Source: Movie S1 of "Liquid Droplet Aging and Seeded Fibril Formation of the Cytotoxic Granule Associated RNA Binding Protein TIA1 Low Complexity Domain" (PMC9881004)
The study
The authors purify the LC domain of the stress granule protein TIA1 (residues 291-386, His-tagged, made in E. coli), in wild-type form and with the disease-linked mutation P362L. They study its condensed states with microscopy, fluorescence assays and solid state NMR.

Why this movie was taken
It is part of the description of droplets early in the sample's time course. Protein at 83 µM is dialysed out of 6 M urea into 150 mM sodium chloride, 20 mM HEPES, pH 7.5. The movie is from 1.5 h, when about 0.8 M denaturant remains. It is a single bright field panel of purified protein in solution, with no cells and no fluorescent marker; the round objects are the droplets. Red arrows added by the authors mark places to watch. Scale bar 50 µm. No clock is printed, and the frame interval is not given. Whether this sample is wild type or P362L is not stated in the text available.

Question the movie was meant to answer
How do the droplets behave over time at this stage, and what does that suggest about their physical state?

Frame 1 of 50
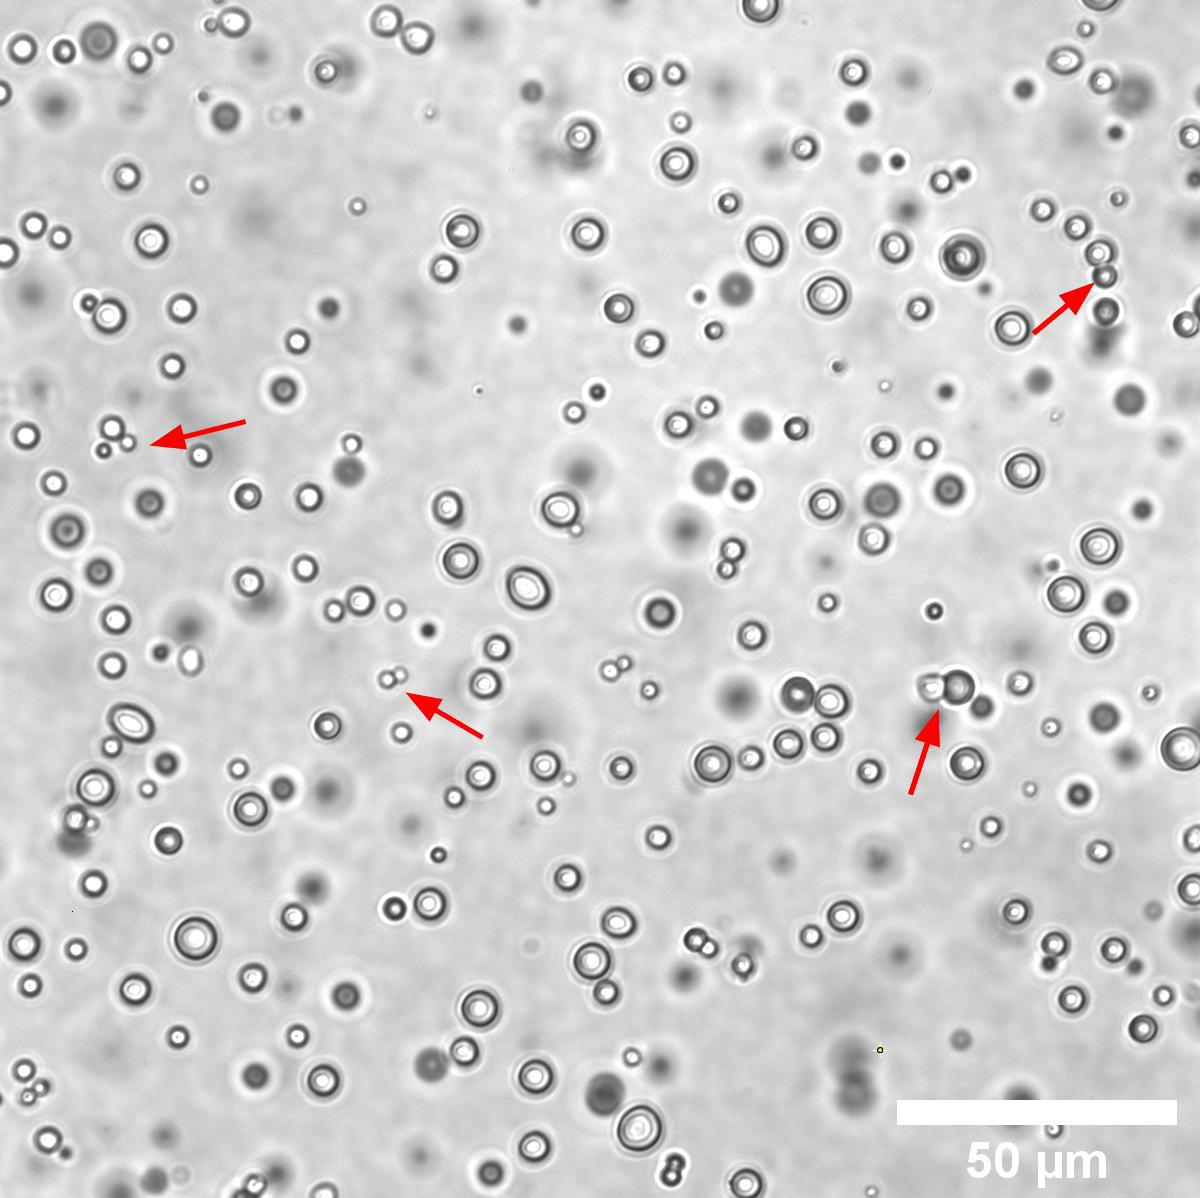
The TIA1 low complexity domain is the disordered, prion-like tail that helps TIA1 condense into stress granules. Here it acts alone: many weak contacts, probably involving its aromatic and polar residues, hold the chains together, while urea weakens those contacts. As dialysis removes the denaturant, the protein's solubility falls and it separates into protein-rich droplets within a dilute solution. At 1.5 h, with about 0.8 M denaturant left, demixing is already well advanced: the field holds many separate droplets, mostly about 3 to 8 µm across, which refract light because they are denser than the surrounding solution.

Most droplets are round, so surface tension has been able to shape them, as expected of a liquid, although a gel that set after rounding would look the same. A few are oval, perhaps from recent mergers still relaxing or from slowed relaxation. Droplets lie at several depths, so some apparent contacts may only be overlaps.

The arrows pick out close pairs and small clusters whose members still have distinct outlines. These are the test: fluid droplets that truly touch should join and round up at a rate set by viscosity against surface tension, whereas gelled ones should stick without merging. One frame cannot decide between these.

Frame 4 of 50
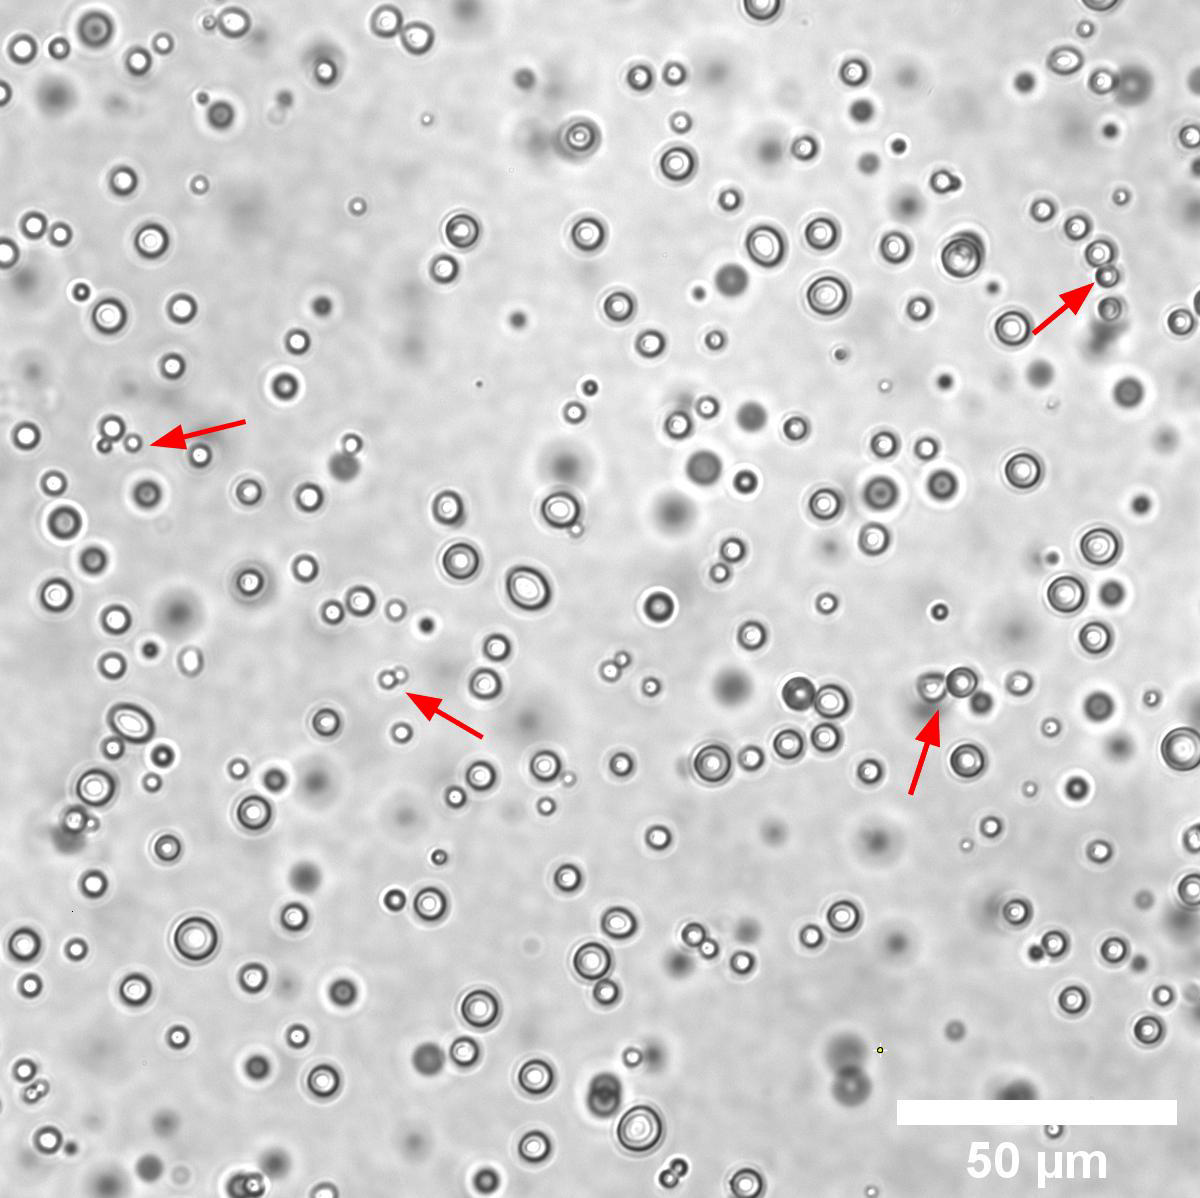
The droplets are in two populations: some have probably settled on the chamber floor, while others remain suspended. Most sharply focused droplets hold their positions, whereas many blurred ones shift together in roughly the same direction, as a slow flow would carry them, with smaller individual displacements that could be Brownian. Some suspended droplets also change focus, so they are moving in depth, though the direction is not certain.

This motion tests the close pairs. In the marked trio, one small droplet moves away while another closes on the largest; the marked pair that overlapped now sits side by side. Elsewhere, a small droplet leaves the larger neighbour it seemed to touch. These partners were therefore overlapping in depth or only loosely associated, and their failure to merge says little about viscosity. The other marked pairs remain close, unfused. The larger oval droplets keep their shape, so any relaxation is slow on this unknown timescale, or they are held by the surface or partly gelled.

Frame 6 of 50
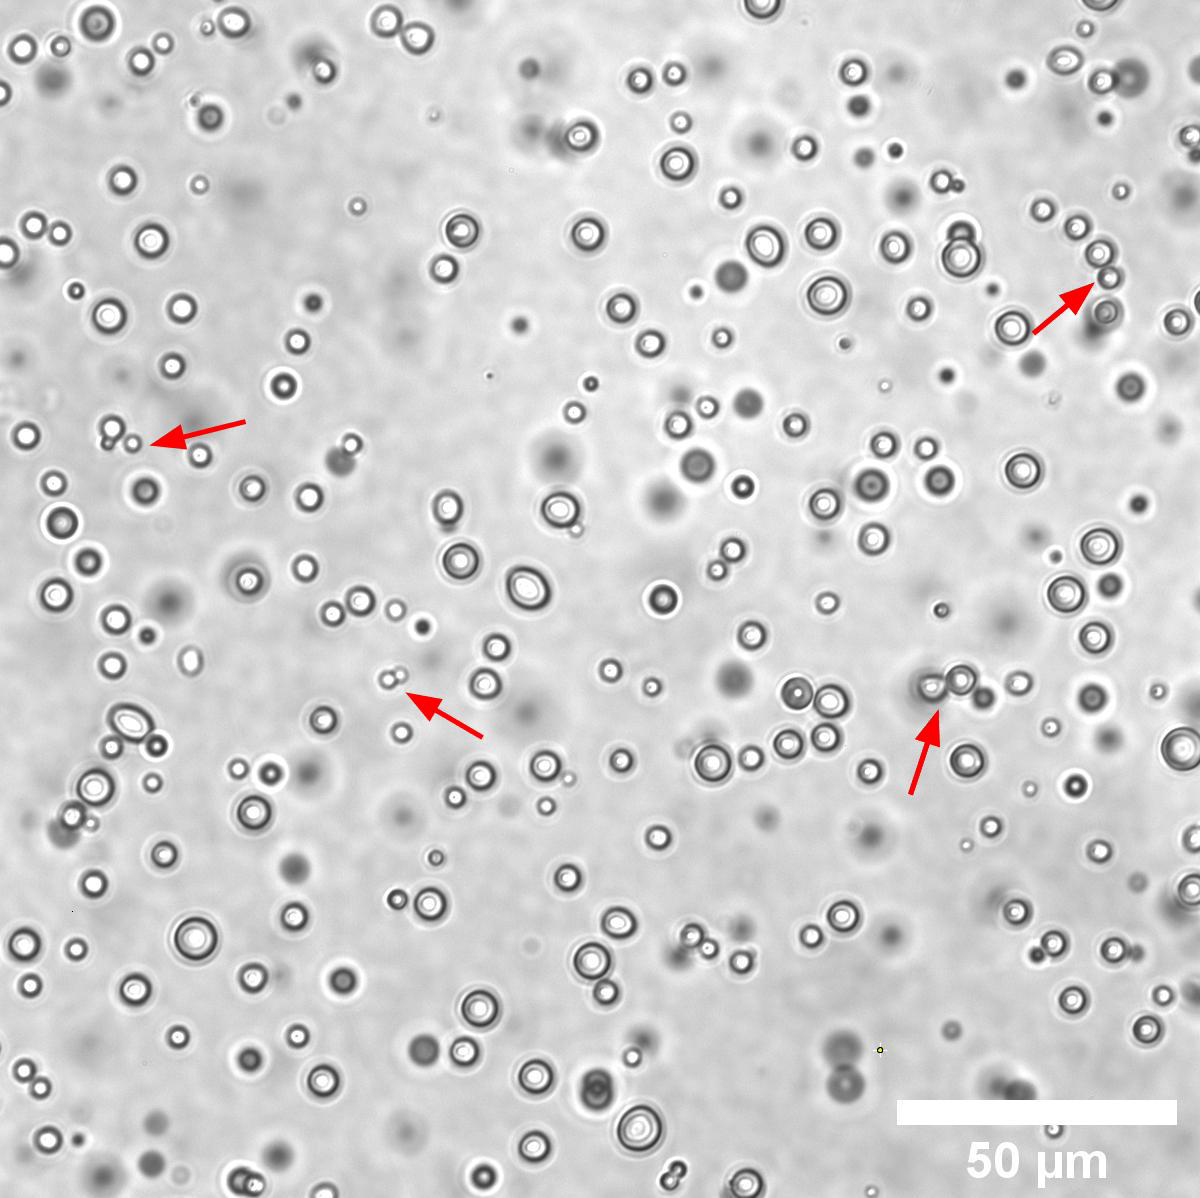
The droplets now give direct evidence of fluidity: two small unmarked pairs appear to coalesce. In one, near the middle of the field, the partners draw together and are then replaced by a single round, slightly larger droplet. The other, near the lower left edge, also becomes one round droplet. Joining and rounding seem to take no more than about one frame interval. The protein chains can therefore probably still rearrange readily, with surface tension pulling the combined volume into a sphere; residual urea may help by weakening chain contacts.

The marked pairs remain distinct, although the small droplet in the trio now appears to touch its largest neighbour. Some may lack true contact: one overlapping unmarked pair slides apart, as droplets at different depths would.

Relaxation time should grow roughly with droplet size, so the larger ovals' persistence is hard to explain by size alone, making surface attachment or locally stiffer material more likely.

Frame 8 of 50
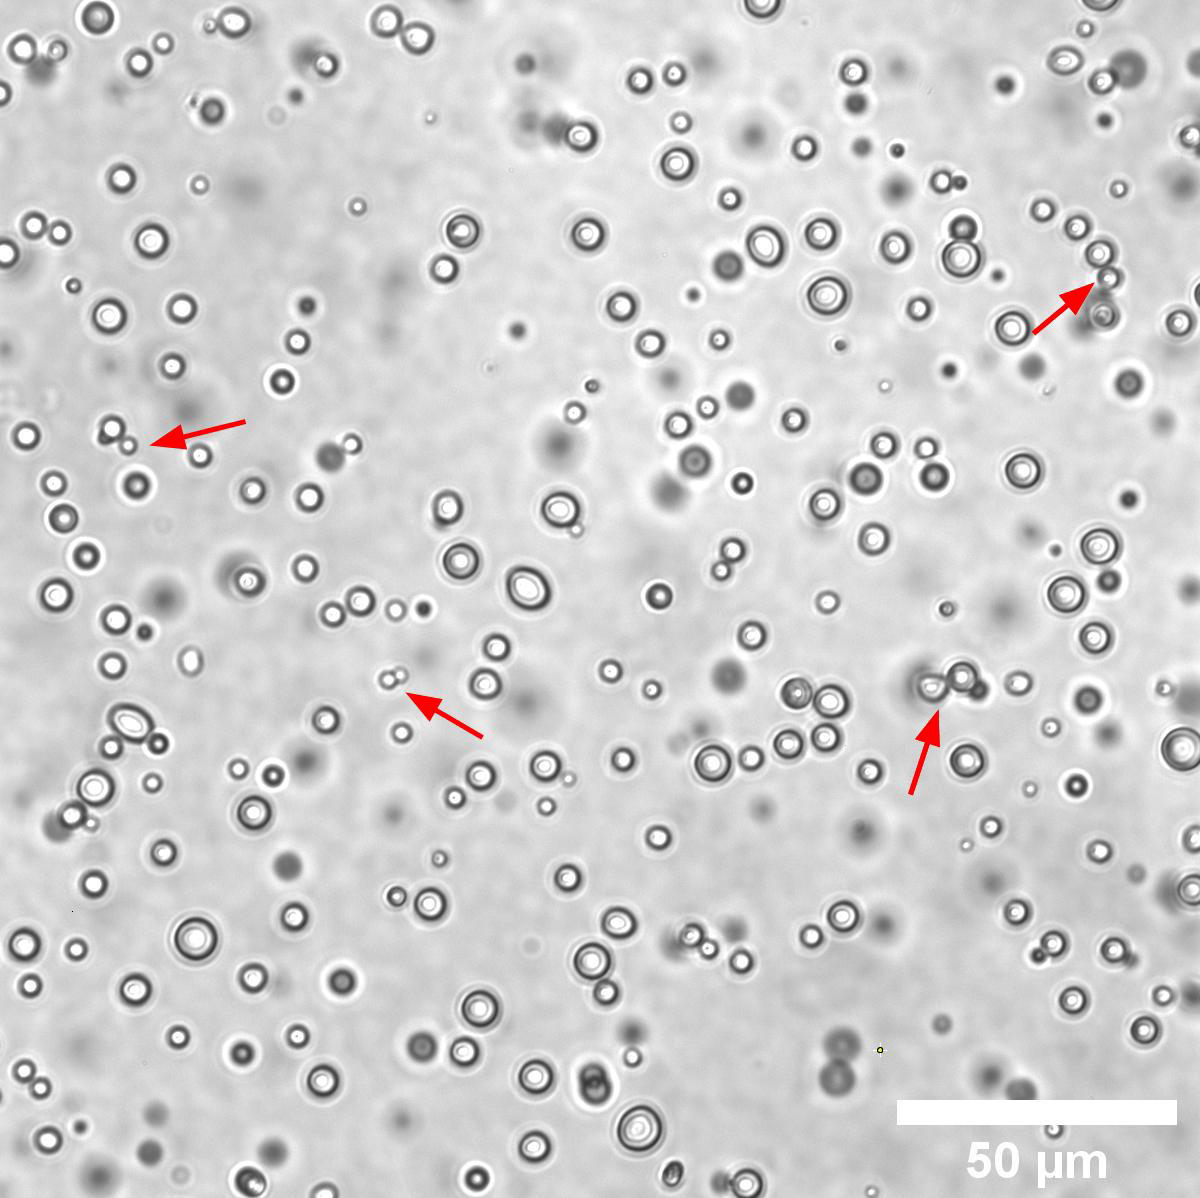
Close pairs in the condensed protein are moving as well as meeting, so a pair that changes outline is not necessarily merging. Near the lower edge, right of centre, two small touching droplets lose the notch between them and by this frame show as one short, tilted oval. A neck that opens and widens would do this in a liquid. Yet two sets of marks remain inside the oval, and this pair is out of focus and drifting, so it may instead be a doublet turning end-on, with one droplet sliding beneath the other. Only what it does next can separate the two; a fused droplet should stay single. The faster joining seen by frame 6 remains the better evidence for fluidity.

In the left marked trio, the loose small droplet drifts nearer while the other tucks against the largest, without clearly merging. The other three marked groups remain unfused, including the tiny pair near the middle. Since small droplets should relax quickly, such persistence suggests no true contact, a trapped film of dilute solution, or local stiffening; these frames cannot tell which.

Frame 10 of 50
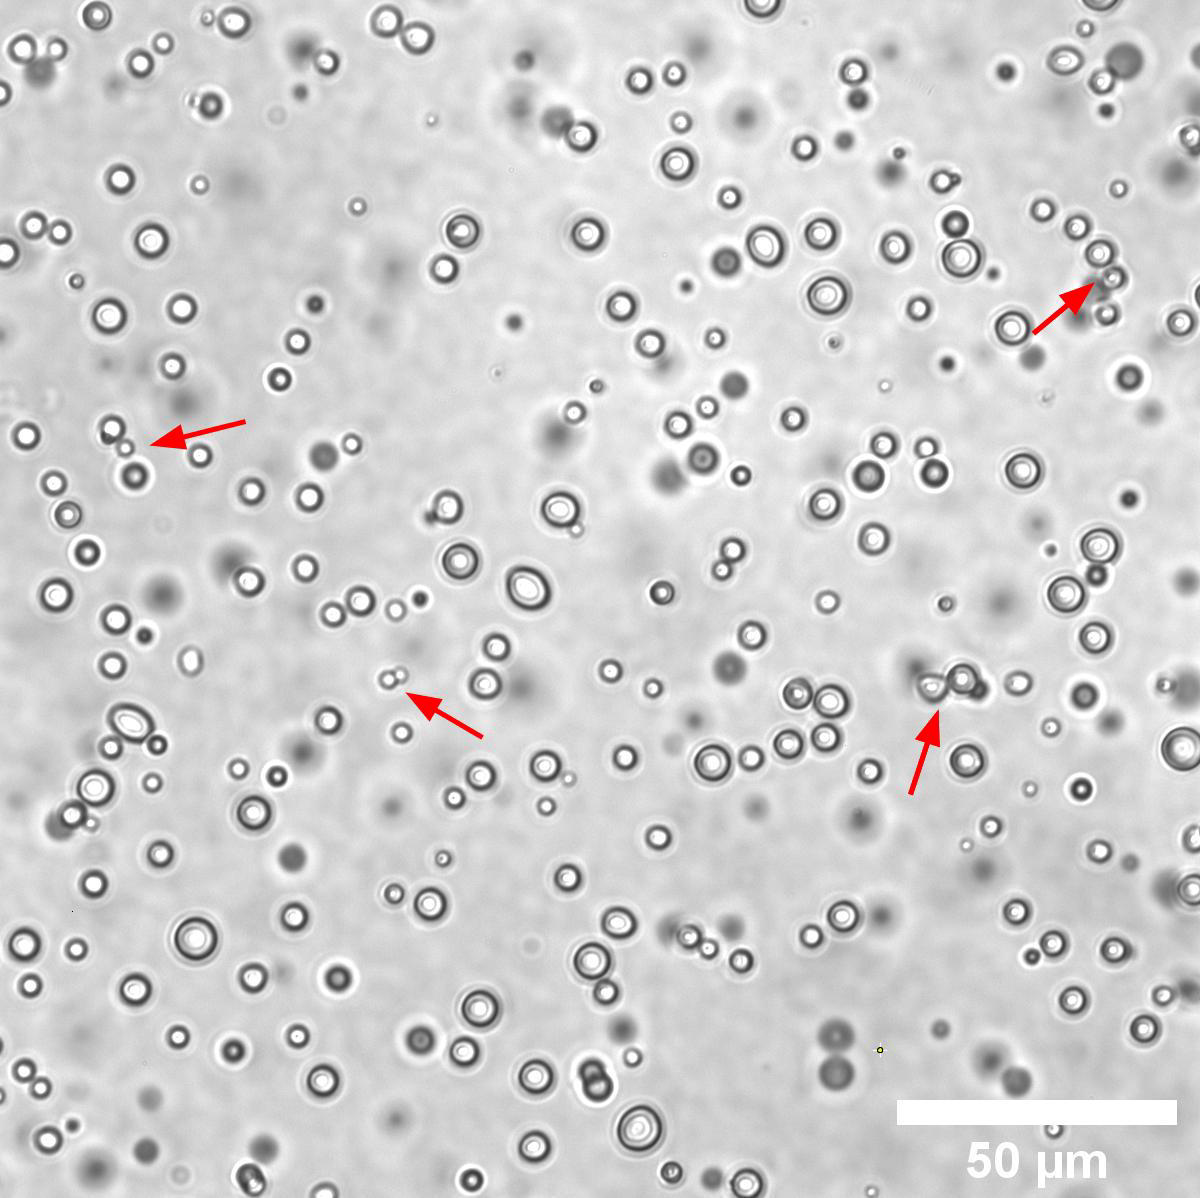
The condensed protein adds no secure fusion here, and the settled droplets show how firmly they are held. Near the lower edge, right of centre, the tilted oval shortens to a nearly round outline. Fusion followed by rounding would give this, but so would a doublet now standing end-on, and doubled marks inside still favour the second reading, so it should not count as evidence of flow yet.

The large ovals, roughly 9 by 7.5 µm, keep the same length-to-width ratio, about 1.2, over these ten frames, whereas one small fused pair rounded within a single interval. Size alone would slow them only about twofold. Most sharply focused droplets also scarcely move between frames, while suspended ones typically move more than half a micrometre. A droplet merely lying on the floor should still jiggle, so the settled ones are probably stuck to it, which could also pin the ovals.

In the left trio, the darker small droplet is slipping under the edge of the largest, while the loose one slides around toward a fourth droplet drifting in from below. The other marked groups remain unfused.

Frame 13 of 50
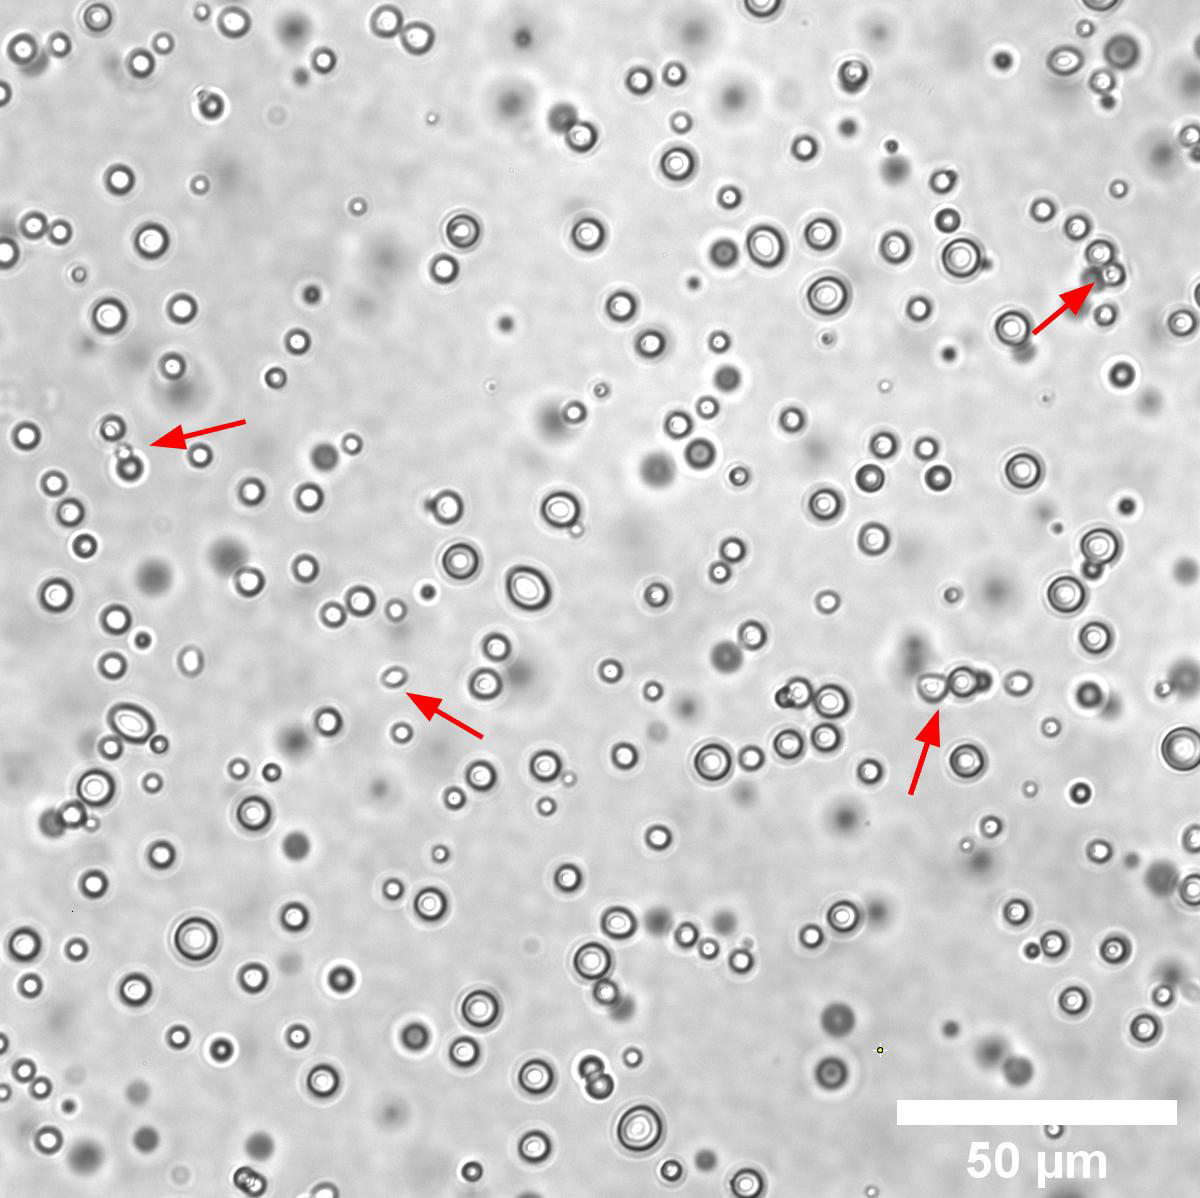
The tiny marked pair near the middle of the field, distinct since the first frame, now coalesces. Its two droplets are still separate at frame 11, then become one short oval at frame 12, and they remain oval at frame 13. The long wait followed by quick joining suggests that the slow step was making contact, probably draining or rupturing the thin film of dilute solution between them. Once the interfaces met, the protein chains could mix and exchange contacts across the neck. This weakens my earlier suggestion that stiffening kept this pair apart. Rounding is still incomplete, so the relaxation itself is unfinished.

In the left marked trio, the darker small droplet slips within the outline of the largest and is barely separable, so it is either beneath it or starting to merge. The loose member moves away from the largest as a newcomer from outside the trio drifts up against it, but those two outlines remain distinct. The upper-right pair also draws closer without clear fusion, and the lower-right pair stays separate. The large ovals still hold their shape, so surface pinning or local stiffening remains possible for them.

